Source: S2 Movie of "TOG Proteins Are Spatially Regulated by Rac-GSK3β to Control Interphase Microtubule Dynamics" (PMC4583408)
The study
The authors use cultured Drosophila S2 cells to ask how the small GTPase Rac, the kinase GSK3β and proteins that bind microtubule plus ends (Msps, Orbit, Sentin, EB1) affect microtubule behaviour in different regions of an interphase cell. They deplete proteins by RNAi or express mutant forms, and track microtubules by hand.

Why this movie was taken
It is the control example for the microtubule tracking, against which the other conditions are compared. One live S2 cell, expected to be spread on concanavalin A-coated glass as in the methods, expresses tRFP-α-tubulin (grey), which labels microtubules. The caption does not say whether the cell received control dsRNA. Single panel, TIRF microscopy. Coloured circles, numbers and lines are drawn on top: each colour and number is a separate microtubule tracked by hand at the cell periphery, and the line is its track. They are not fluorescence. Images 1 s apart for 4 min; the printed counter runs from 0 to 240, consistent with seconds. Scale bar 5 µm.

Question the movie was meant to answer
How do individual microtubules at the edge of a control cell behave over time?

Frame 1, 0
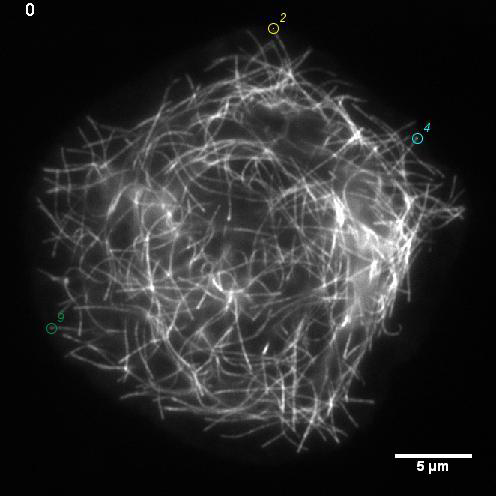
This interphase S2 cell has spread flat, and its microtubules, αβ-tubulin polymers labelled by tRFP-α-tubulin, fill the cell almost to its rim. In other work, interphase S2 cells lack a dominant centrosomal organiser and nucleate microtubules from many sites. This array fits that picture: filaments cross in all directions and meet at several local foci, with no single aster. The denser, brighter meshwork on one side probably reflects overlapping or bundled microtubules.

Microtubules normally grow by adding GTP-tubulin at their plus ends, then switch to rapid shortening (catastrophe) and may recover (rescue). Msps promotes polymerisation, Orbit favours persistence and pausing, and EB1 recruits partners such as Sentin to growing ends. The study asks how Rac and GSK3β tune this machinery by region; this control cell provides the baseline.

At the periphery the array thins enough to resolve single ends, and three (2, 4 and 9) are already marked for tracking. These are probably plus ends, though tubulin label alone does not show polarity. Many ends point outward and stop in a faint haze of tubulin, probably unpolymerised, that extends to the cell margin. Others bend along the edge, and one curls into a hook, suggesting compression or pushing by motors. One still frame cannot say which ends are growing, pausing or shrinking.

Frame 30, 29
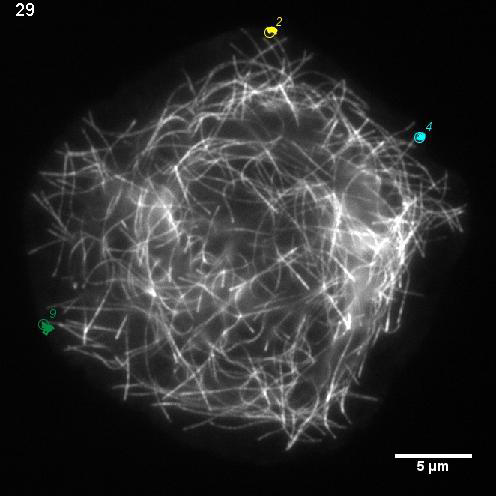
The three tracked ends are dwelling at the cell periphery, with little net growth or shrinkage. After 29 s their tracks are tight knots: ends 2 and 4 finish within about 0.3 µm of their starts, and end 9 lies about half a micrometre farther out. Growing microtubules in other animal cells usually cover a micrometre or more in this time, so these ends are probably paused, or switching between very short growth and shrinkage. Some of the jitter may be sideways bending or hand-tracking error. Orbit or cortical contacts could hold them there, but neither is labelled. Not every edge microtubule behaves this way: an untracked bright filament beside the hook extends about 0.8 µm between clock 20 and 29, near 5 µm/min, probably by polymerising.

The interior is far less still. The bright central focus loosens and its filaments redistribute, while others bend, shift sideways or line up into a straight diagonal. Motor-driven sliding, which kinesin-1 powers in other S2 cell work [PMC7021487], probably contributes alongside polymer turnover. The hook at the edge opens into a shallower curve but survives, so its bend is slowly relaxing. The focus was at least partly a transient crossing of filaments, weakening its reading as a fixed nucleation site.

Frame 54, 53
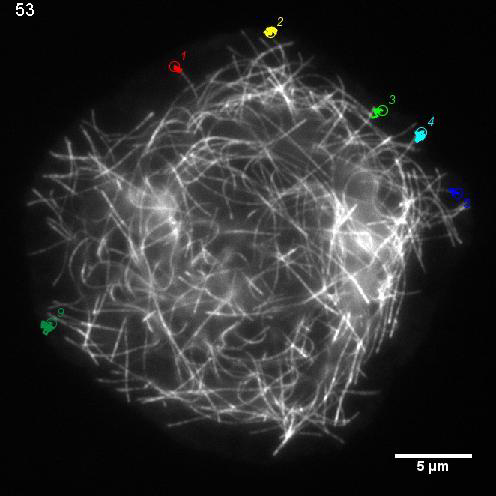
The tracked peripheral ends keep dwelling, and three more now do the same. Ends 2 and 4 still hover near their starting points after 53 s. End 9 has slipped about half a micrometre back inward, giving up its earlier outward gain, so that gain was a brief excursion rather than sustained growth. Ends 5, 3 and 1, followed from about clock 34, 37 and 45, wander only about half a micrometre near the margin. Similar behaviour at several separate places suggests that the edge favours pausing or very short growth and shrinkage, perhaps through Orbit or cortical contacts. The tracked ends may not represent every microtubule there: the untracked filament beside the hook keeps extending, by about 1 µm between clock 29 and 40, at the same steady pace near 5 µm/min.

Deeper in the cell, the array is still remodelling. The earlier straight diagonal is gone, a long straight filament now crosses another interior region, and a brush-like convergence sharpens in the dense meshwork. Sliding, bending and turnover could all contribute. Nearby, filaments curve around a rounded region, probably skirting an unlabelled organelle.

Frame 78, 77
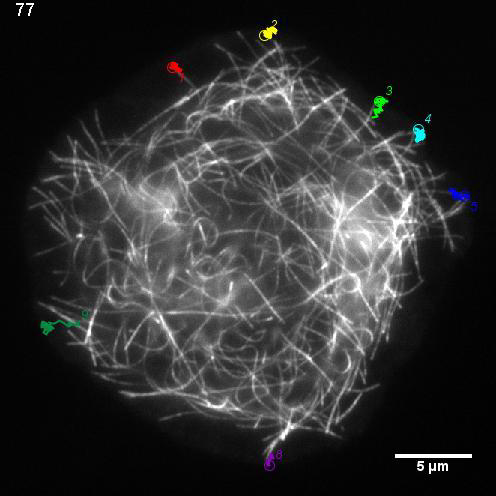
Catastrophe has now ended the dwelling at one site. Microtubule 9, held near the margin for almost a minute, loses about 1.7 µm inward within roughly 8 s after clock 53, near 13 µm/min, with one brief slowing. Such speed along its own axis fits rapid depolymerisation, probably after its stabilising GTP-tubulin cap was lost, better than drifting or bending. Its track then stops, so rescue cannot be judged. Edge dwelling is therefore metastable: ends 1, 2 and 4 still move little, while 3 and 5 each creep about half a micrometre toward the margin. End 8, newly tracked from about clock 66 at a splayed bundle, advances roughly 0.5 µm outward, suggesting slow growth.

Inside, one horizontal filament's end advances steadily by about 2.5 µm, near 6 µm/min, through polymerisation or sliding; without fiducial marks the label cannot separate them. Another filament beside the dense meshwork buckles into a hook, probably from motor pushing or growth against an obstacle.

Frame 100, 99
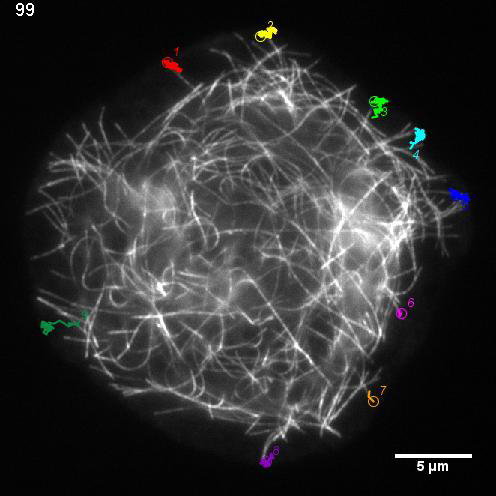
Shortening has ended a second edge dwell. Microtubule 4, nearly stationary for 80 s, retreats about 1.2 µm inward between clock 79 and 87, near 10 µm/min, and its track then stops. That retreat exceeds its usual jitter, so catastrophe is likely, though rescue cannot be judged. End 5 gives back about 0.6 µm around clock 97, losing its earlier outward gain, but then holds, so this was a short excursion. Ends 1, 2 and 3 persist: 1 makes small outward and inward excursions, while 2 and 3 shift about 0.3 µm, partly sideways. End 8 has stalled, so its earlier advance was a brief excursion rather than sustained growth. End 7, followed from about clock 94, moves roughly half a micrometre toward the margin, probably by growing; end 6 is too new to judge.

Inside, a diagonal filament's leading end advances at least 2 µm and overlaps another filament while its rear bends into an arch. Sliding or polymerisation could drive this. The end of the horizontal filament folds into a V-shaped kink, consistent with compression. The hook by the dense meshwork opens from a near-ring into a wider, fainter curve, so some of its strain is released while a bend remains.

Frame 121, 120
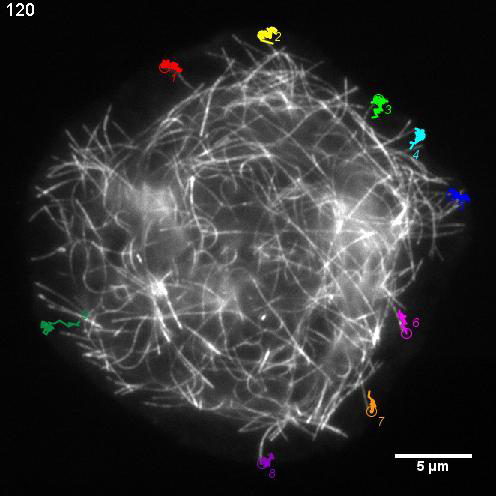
Growth dominates at one stretch of the margin, while another loses an end abruptly. End 6 advances about 1.3 µm outward along its own axis, creeping at first and covering more than half that distance in the last 7 s, near 6 to 7 µm/min. End 7 adds about 0.6 µm at a steadier, slower pace, so its first move was not a passing excursion. Both probably polymerise, though sliding of the whole filament could contribute. Their different speeds show how individually these ends behave. Ends 1, 3, 5 and 8 stay within about 0.4 µm of where they were. End 2, which dwelt for over 100 s, moves about 1 µm back toward the array between clock 103 and 107, near 15 µm/min, and its track then stops. Catastrophe is likely, though part of the move is sideways.

Inside, the V-shaped kink disappears within seconds, and the arch of the diagonal filament fades while its straight part remains. The arch may have depolymerised, or bent upward out of the thin TIRF-illuminated layer. Elsewhere, filaments gather into a sharper star-like focus, through sliding, bundling or local nucleation.

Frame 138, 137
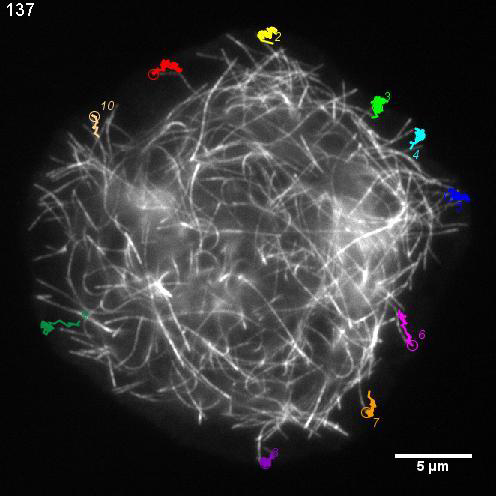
Outward growth now occurs at three separate stretches of the margin, at different paces. End 10, tracked from about clock 122 in the splayed filaments at the edge, gains about 1.2 µm by clock 134, near 6 µm/min, then stops, probably pausing. End 6 adds nearly 0.9 µm in uneven steps, with slower net progress than in its earlier burst. End 1 leaves its long dwell and extends about 0.8 µm, mostly by clock 126 to 128, but bends along the margin. Its tip is probably polymerising while the cortex or a motor deflects it, so dwelling can give way to growth as well as to shortening. End 3 does the opposite, slipping about half a micrometre inward after clock 122, by slow shortening or sideways displacement. End 7 halts and shifts about 0.3 µm sideways; ends 5 and 8 stay put.

In the dense meshwork, separate bright segments align into one continuous curved bundle as one segment's tip advances to meet the next, through sliding, crosslinking or elongation. The star-like focus persists, but its rays rearrange, so it could be a flexible bundle or a local nucleation site.

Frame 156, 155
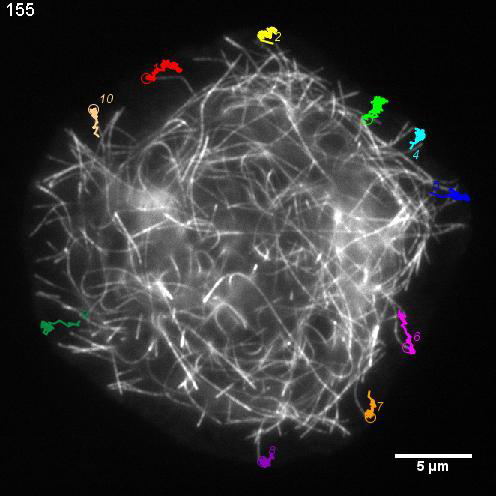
Growth at the margin gives way to mixed behaviour, with one abrupt loss. End 5, which had stayed within about a micrometre for 100 s, retreats roughly 1.2 µm inward between clock 139 and 142 and its track then stops; this is probably another catastrophe. End 3 keeps slipping inward far more slowly, about 0.8 µm over the interval, which fits weak shortening or sideways displacement. End 6 adds about half a micrometre by clock 143, then gives most of it back while its filament bends. End 10 inches about 0.4 µm outward, so its stop was a pause. End 1 creeps about 0.4 µm farther along the margin, end 7 shifts slightly, and end 8 stays put.

Inside, the faded arch apparently returns from the bright tip of the same diagonal filament. That favours bending out of the TIRF layer over depolymerisation. A short bright segment beside it advances about 1.5 µm and comes to look continuous with the arch, suggesting sliding or growth. A neighbouring filament buckles into a peaked loop, probably under compression. The curved bundle in the dense meshwork stays continuous along the same path, so it is more than a chance alignment of segments, although its ends dim.

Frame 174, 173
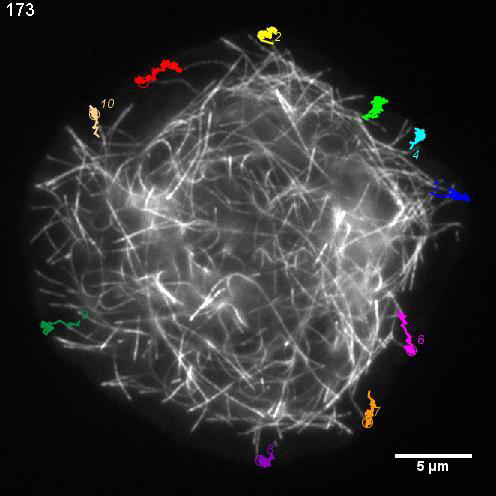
Dwelling again dominates at the margin, and the small losses there are reversible. End 1 advances about 0.7 µm farther along the edge by clock 167, then gives back roughly half, through brief shortening or bending. End 6 recovers most of what it gave up, so its retreat was not a lasting catastrophe. Ends 7 and 10 shift only about 0.3 µm, outward and inward respectively, and end 8 holds. Track 3 stops near clock 155 without a rapid retreat, so its fate is unknown.

Inside, the bright tip of the arched filament advances about 1.5 µm, near 5 µm/min, while the arch keeps its place and shape. The tip may be polymerising, or the whole filament may be sliding along its own curve. The neighbouring loop comes to overlap this shaft, making a bright crossing that then spreads into near-parallel filaments; crosslinking is possible but untested. A short segment near the arch barely moves, then fades by clock 167, by depolymerising or leaving the TIRF layer.

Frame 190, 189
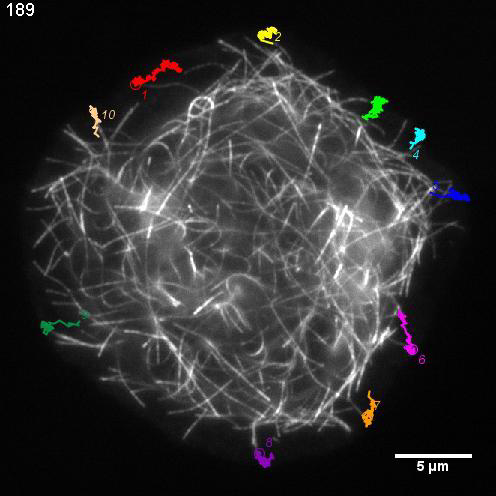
Bending now dominates over tip turnover. Just inside the margin, a microtubule folds back on itself within about 10 s: a sharp corner by clock 176 to 178 opens into a tight loop with two roughly parallel limbs, about 1.5 µm across. Microtubules are far too stiff for thermal motion to do this, so motors, probably kinesin-1, or growth against an obstacle are likely pushing it; overlap with a second filament could complete the ring. The inner end of one limb meanwhile advances about 1 µm deeper, near 4 µm/min, by growth or sliding. The loop then persists, so it may be held by crosslinks or continued force.

At the edge, dwelling mostly continues: end 1 extends about half a micrometre, end 8 slips inward by a similar amount, end 7 shifts about 0.4 µm, and 6 barely moves. End 10 slips roughly 0.6 µm back, partly sideways, mostly by clock 178, and its track stops after 182. Slow shortening or bending could explain this, and its later fate is unknown. Deeper inside, the diagonal filament's bright tip stops advancing though its arch remains. The star-like focus loosens, favouring a transient convergence over a stable nucleation site.

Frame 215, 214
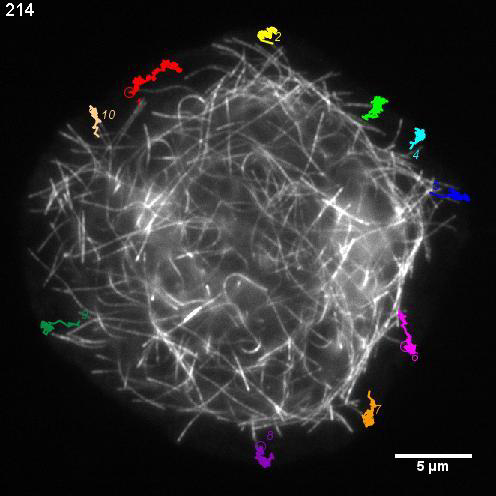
Motor pushing or local growth is still reshaping the array, while the margin mostly dwells. The tight loop just inside the margin opens into a simple arch within about 20 s, losing one parallel limb. Stable crosslinking therefore looks unlikely; stored bending strain probably relaxed once the pushing or contact weakened, or part of the loop depolymerised.

The bright tip of the arched diagonal filament moves roughly 1 µm farther while its arch keeps its place, so the stop noted at clock 189 was only a pause. The brush of short filaments beneath it dwindles to one limb that seems to join the arch. A bright rod nearer the edge advances about 1 µm from clock 202, by sliding or growth. Near end 6, splayed filaments line up along the margin, perhaps deflected by the cortex or bundled.

End 1 resumes, adding about 0.7 µm along the edge, mostly after clock 206. Ends 6 and 8 shift by 0.4 to 0.5 µm, partly sideways or inward, without any rapid retreat, so no catastrophe is evident.

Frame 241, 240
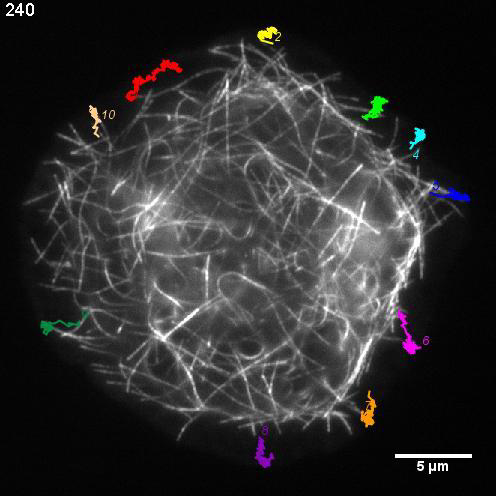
Peripheral dwelling largely lasts to the end of this control record, while deeper microtubules still elongate and bend. End 1 stalls after its growth along the edge. End 8 slips about half a micrometre farther inward by clock 237, too slowly for a clear catastrophe, and its track then stops. End 6 jumps roughly 0.8 µm between clock 223 and 228, mostly across its earlier axis, so bending is likelier than growth. End 7, which had dwelt for over 100 s, slips about 0.6 µm inward and sideways between clock 224 and 228; its track stops just after, so shortening is possible but unproven.

Inside, a short rod near the arched filament lengthens by about 2 µm, near 4 to 5 µm/min, while its rear stays roughly in place. That favours polymerisation over sliding, though more of it could be entering the TIRF layer. A bright filament tip in the dense meshwork advances at a similar pace, but its rear is unclear. A curved filament just inside the margin, between ends 6 and 7, tightens into a hook by clock 236, then within a second or two only a straight filament remains there. The bend may have sprung straight into the bundle, or depolymerised.

Across four minutes, tracked ends mostly dwell, with brief growth and occasional abrupt loss.

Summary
Microtubules in this spread interphase S2 cell form a dispersed network without one dominant organiser. They normally turn over by adding and losing tubulin at their ends. At the margin, tracked ends mostly dwell, moving about half a micrometre or less for tens of seconds. Dwelling ends abruptly at microtubule 9 (about 1.7 µm lost, soon after clock 53), 4 (about 1.2 µm, 79 to 87), 2 (about 1 µm, 103 to 107) and 5 (about 1.2 µm, 139 to 142), probably by catastrophe. End 3 instead slips inward slowly, about 1.5 µm from 122 to 155. Others advance: end 6 grows outward from about clock 100 to 143, end 10 from 122 to 134, and end 1 creeps along the margin, fastest around 120 to 128. End 6 also gives back and regains a small distance around 155 to 173. Meanwhile the interior keeps remodelling: filaments elongate, buckle into hooks and loops that usually open or vanish within tens of seconds, and gather into foci that disperse. Motor sliding and polymerisation probably both contribute, but tubulin label alone rarely separates them.

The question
Peripheral microtubules spend most of their tracked time paused or in very small excursions, punctuated by brief growth (about 6 to 7 µm/min at its fastest in ends 6 and 10) and occasional rapid shortening (about 10 µm/min in microtubule 4, near 13 to 15 in 9 and 2, faster still in 5). Ends behave individually, even at the same time. The compact tracks at clock 77, the outward tracks of 6 and 10 at 137, and the complete tracks at 240 show this best. In the study's Msps 3K3A example, tracked the same way, many tracks run for several micrometres along the edge, so the compact control tracks are not simply a limit of hand tracking. The answer is partial: ten hand-picked microtubules in one cell give no reliable frequencies, and an untracked edge filament grew steadily by about 1.7 µm between clock 20 and 40. Polarity is unmarked, tracks stop after abrupt losses so rescue cannot be judged, and the movie cannot identify which proteins cause dwelling.

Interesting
1. End 1 travels about 3.5 µm along the margin rather than stopping there. The cortex may deflect a growing tip, or a motor may steer it. Growth is fairly likely; the steering mechanism is a guess. Imaging EB1 with cortical actin, then removing candidate motors, would test it.

2. End 8 retreats about 1.6 µm between roughly clock 174 and 237, far more slowly than microtubule 9. This could be repeated short shortening and recovery, or the whole filament being pulled inward. The retreat is clear, its cause is not. Photoconverted tubulin marks would show whether the lattice moves.

3. From clock 155 to 173, and again by 214, a diagonal filament's tip advances while its arch keeps its shape. It may be growing, or sliding along its own curve. I cannot choose between these. Marking the lattice would distinguish them, and kinesin-1 depletion would test motor drive.

